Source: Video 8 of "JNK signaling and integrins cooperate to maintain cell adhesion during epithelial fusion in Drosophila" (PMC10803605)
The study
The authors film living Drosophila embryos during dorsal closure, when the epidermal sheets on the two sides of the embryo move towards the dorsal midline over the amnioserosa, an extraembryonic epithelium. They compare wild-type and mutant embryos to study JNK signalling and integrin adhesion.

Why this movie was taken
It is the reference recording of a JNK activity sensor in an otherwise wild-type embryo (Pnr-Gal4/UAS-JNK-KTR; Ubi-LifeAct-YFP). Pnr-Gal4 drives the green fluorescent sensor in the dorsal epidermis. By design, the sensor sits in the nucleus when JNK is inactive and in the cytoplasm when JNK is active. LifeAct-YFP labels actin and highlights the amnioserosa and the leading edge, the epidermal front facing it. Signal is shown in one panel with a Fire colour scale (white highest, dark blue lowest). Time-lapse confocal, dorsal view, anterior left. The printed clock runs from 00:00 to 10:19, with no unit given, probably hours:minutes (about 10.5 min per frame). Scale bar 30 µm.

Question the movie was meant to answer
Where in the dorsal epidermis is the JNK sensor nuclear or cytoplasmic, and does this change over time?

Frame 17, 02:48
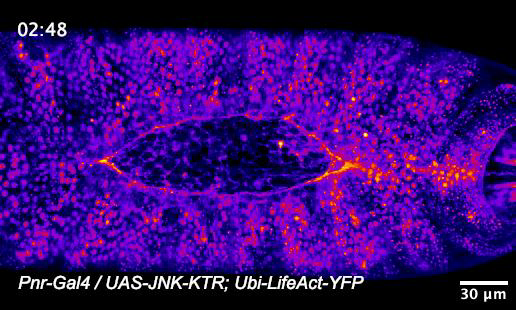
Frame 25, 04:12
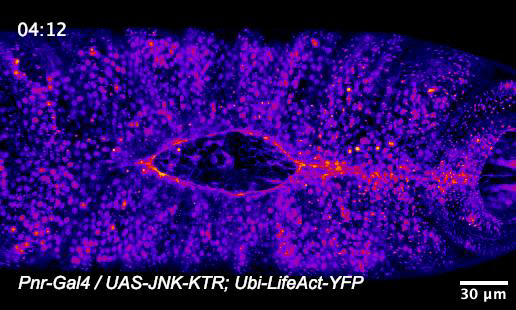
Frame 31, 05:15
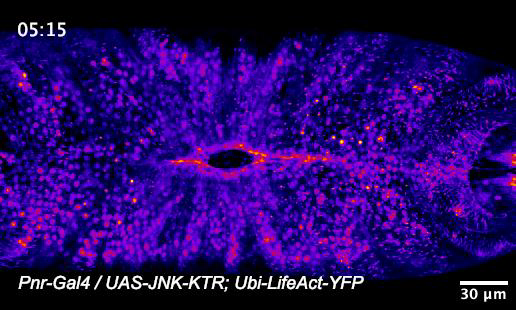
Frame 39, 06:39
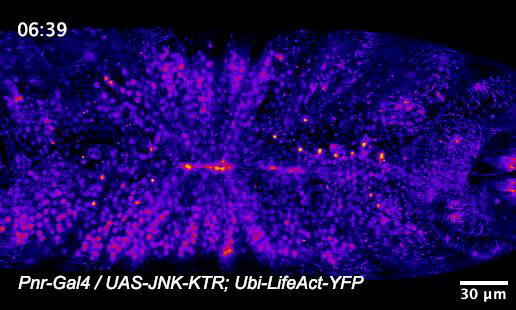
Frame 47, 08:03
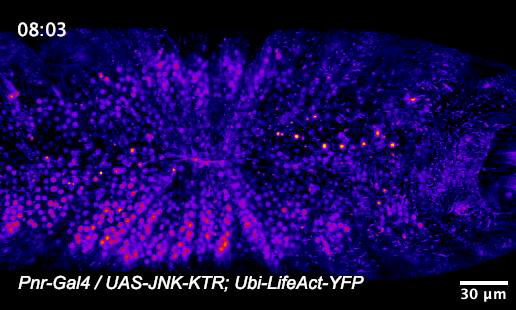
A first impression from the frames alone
Sensor becomes diffuse in a broad stretched fan of flank cells during the fastest closure, then nuclei reappear. Seen: around 03:30-04:12 many flank nuclei level with the gap are distinct. By 04:54-05:15 the same region shows streaks of diffuse sensor converging on the opening, reaching far beyond the leading-edge row. From about 06:39-08:03 round nuclei are again clear, especially on one flank. Known: JNK activity in closure is usually described as strongest in leading-edge cells. Inference: stretched lateral cells may activate JNK transiently, perhaps mechanically, as the opening shrinks. Alternatives are nuclei flattened or moved out of focus by stretch, or more cytoplasm in the projection. Because the change reverses, it can be tested in single cells.

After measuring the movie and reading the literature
Blurred nuclei beside the closing back gap
As the hole in one fly embryo's back closes, nuclei in a narrowing wedge of skin on both sides become hard to see for more than an hour, and the blurring goes with how much the tissue is squeezed lengthwise rather than how much it is stretched, so this movie cannot show that a stress signal switched on.

The tests that would settle this, a nuclear marker, a nonphosphorylatable sensor in this tissue and the z-stack, cannot be run on this movie. What follows is one embryo in one merged panel.

When the dorsal gap shrinks to its last opening, the flanking epidermis is drawn into a fan. The first reader saw nuclei vanish there and return, and suggested a brief burst of JNK caused by stretch.

The blurring is real. Following the tissue by optical flow, nuclear contrast falls to 0.80 or less in 7 of 8 near-edge fan patches, against 3 of 32 elsewhere. Bleaching or a movie-wide focus change cannot make that pattern.

The description needs narrowing. On the lower side the zone reaches only about 30 µm from the edge; nuclei farther out become sharper. The loss starts at frames 24-26 and the gap shuts by 33-34, yet 6 of 8 near patches are still blurred at frames 40-43. Return in the same tissue comes late, is partial, and occurs on the lower side only.

The word 'stretched' is the weakest part of the idea. Across 40 patches the loss of contrast goes with shortening along the body axis (rho 0.67) and with loss of area (0.75), not with dorsoventral lengthening (-0.05). Cells are chiefly being packed together. In a projection, packed nuclei and cytoplasm overlap; bright values near the lower edge fall about as in controls while the gaps fill in. I therefore favour geometry, at about 60%.

Several measurements go against me. Warping earlier images by the measured flow predicts contrast of 0.22-0.24 with mild blur, not the 0.15 seen. Three far patches were squeezed and stayed crisp, and the lower side recovers while still narrow. The outline retreats clearly only on the upper side, and a sharpness test does not show defocus near the edge. Stacking or defocus is thus untested as the cause.

Sensor export remains possible, including a response to compression. A puc reporter in one mys1/+ embryo marked no broad flank fan, which is weak evidence. I could not calibrate the measure: the actin cable spoils the leading-edge control, and the mys1 flanks behave inconsistently.

The source paper reports no fan. It reports lateral sensor export only in hep1 and mys1 mutants, and says wild-type nuclei become uniform after closure. Stretch-activated JNK is known in Drosophila cells. What is left as new is a local, persistent blur whose meaning is unresolved; a JNK reading should not be drawn from this movie alone.

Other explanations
1. Real sensor export in several rows behind the edge (about 25% in all: persistent about 17%; transient and stretch-driven as proposed about 8%).
FOR: convergence under-predicts the loss; the lower side partly recovers without re-widening. The loss occurs in tissue that had clear nuclei at frame 20, 27-44 px from the edge (0.27-0.275), so it is not leading-edge cells sliding into a box. Stretch activates JNK in Drosophila cells (PMC3236745).
AGAINST stretch: no relation to dorsoventral lengthening; persistence over an hour after closure. JNK driven by compression would fit a check and is not excluded.
WEAK AGAINST: in 1 of 1 mys1/+ embryo (Video10) puc-Gal4>GFP marks a midline band and no broad flank fan to clock 18:45; different genotype, reporter delay.

2. Nuclei flattened or displaced basally (about 10%): untested, no z-stack.
3. LifeAct-YFP filling the gaps in the shared panel (about 5%): untested, no separate channel.

CALIBRATION CAME OUT INCONCLUSIVE: the leading-edge band, known JNK-positive, is not reliably less contrasted, because the actin cable contaminates it. In mys1 the lower flank falls 0.275 to 0.165 but the upper flank does not stay low (0.244, 0.188, 0.253). The measure is not proven to read JNK.

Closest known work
Nearest: PMC10803605 (source; passages and Fig 4 opened). Same sensor and tissue; broad lateral cytoplasmic signal in hep1 and mys1, stated absent in wild type. Left as new: local, persistent loss of nuclear contrast beside the last seam in one wild-type embryo, meaning unresolved.
PMC3236745 (passages opened): stretch activates a JNK FRET sensor in Drosophila cells, integrin-dependent; not this tissue.
PMC9148979 (passages opened): lateral cells elongate dorsoventrally in closure, three rows measured; no JNK sensor in passages found.
PMC5495517 (passages opened): JNK in leading-edge cells, Egfr in lateral cells; no live JNK sensor in passages read.
PMC9167624 (passage opened): ERK-KTR with a red nuclear marker, the control missing here.
Seven searches (titles and abstracts only) found no wild-type flank JNK fan.

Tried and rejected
- Fixed boxes: tissue moves through them; replaced by flow-tracked patches.
- Bleaching or global focus: image mean falls smoothly 77 to 19 while 4 of 4 controls gain contrast to frame 32; rejected as sole cause. Controls drift after frame 50 and single late frames (55-56) drop, so late values are noisy.
- Repeated or spliced frames: no near-zero differences.
- Pure convergence by warping and by rigid nuclei: effect too small.
- Fine/coarse sharpness as focus test: inconclusive.
- Leading-edge positive control: inconclusive.
- Automated cable gap unreliable before frame 25.
- Single-cell ratios not attempted: no nuclear or membrane channel, nuclei a few pixels wide.
- Flow not hand-checked; the kymograph shows the same converging stripes.
- First draft said every fan patch lost contrast and there was no rebound; corrected to 7 of 8, and to late partial recovery on the lower side.

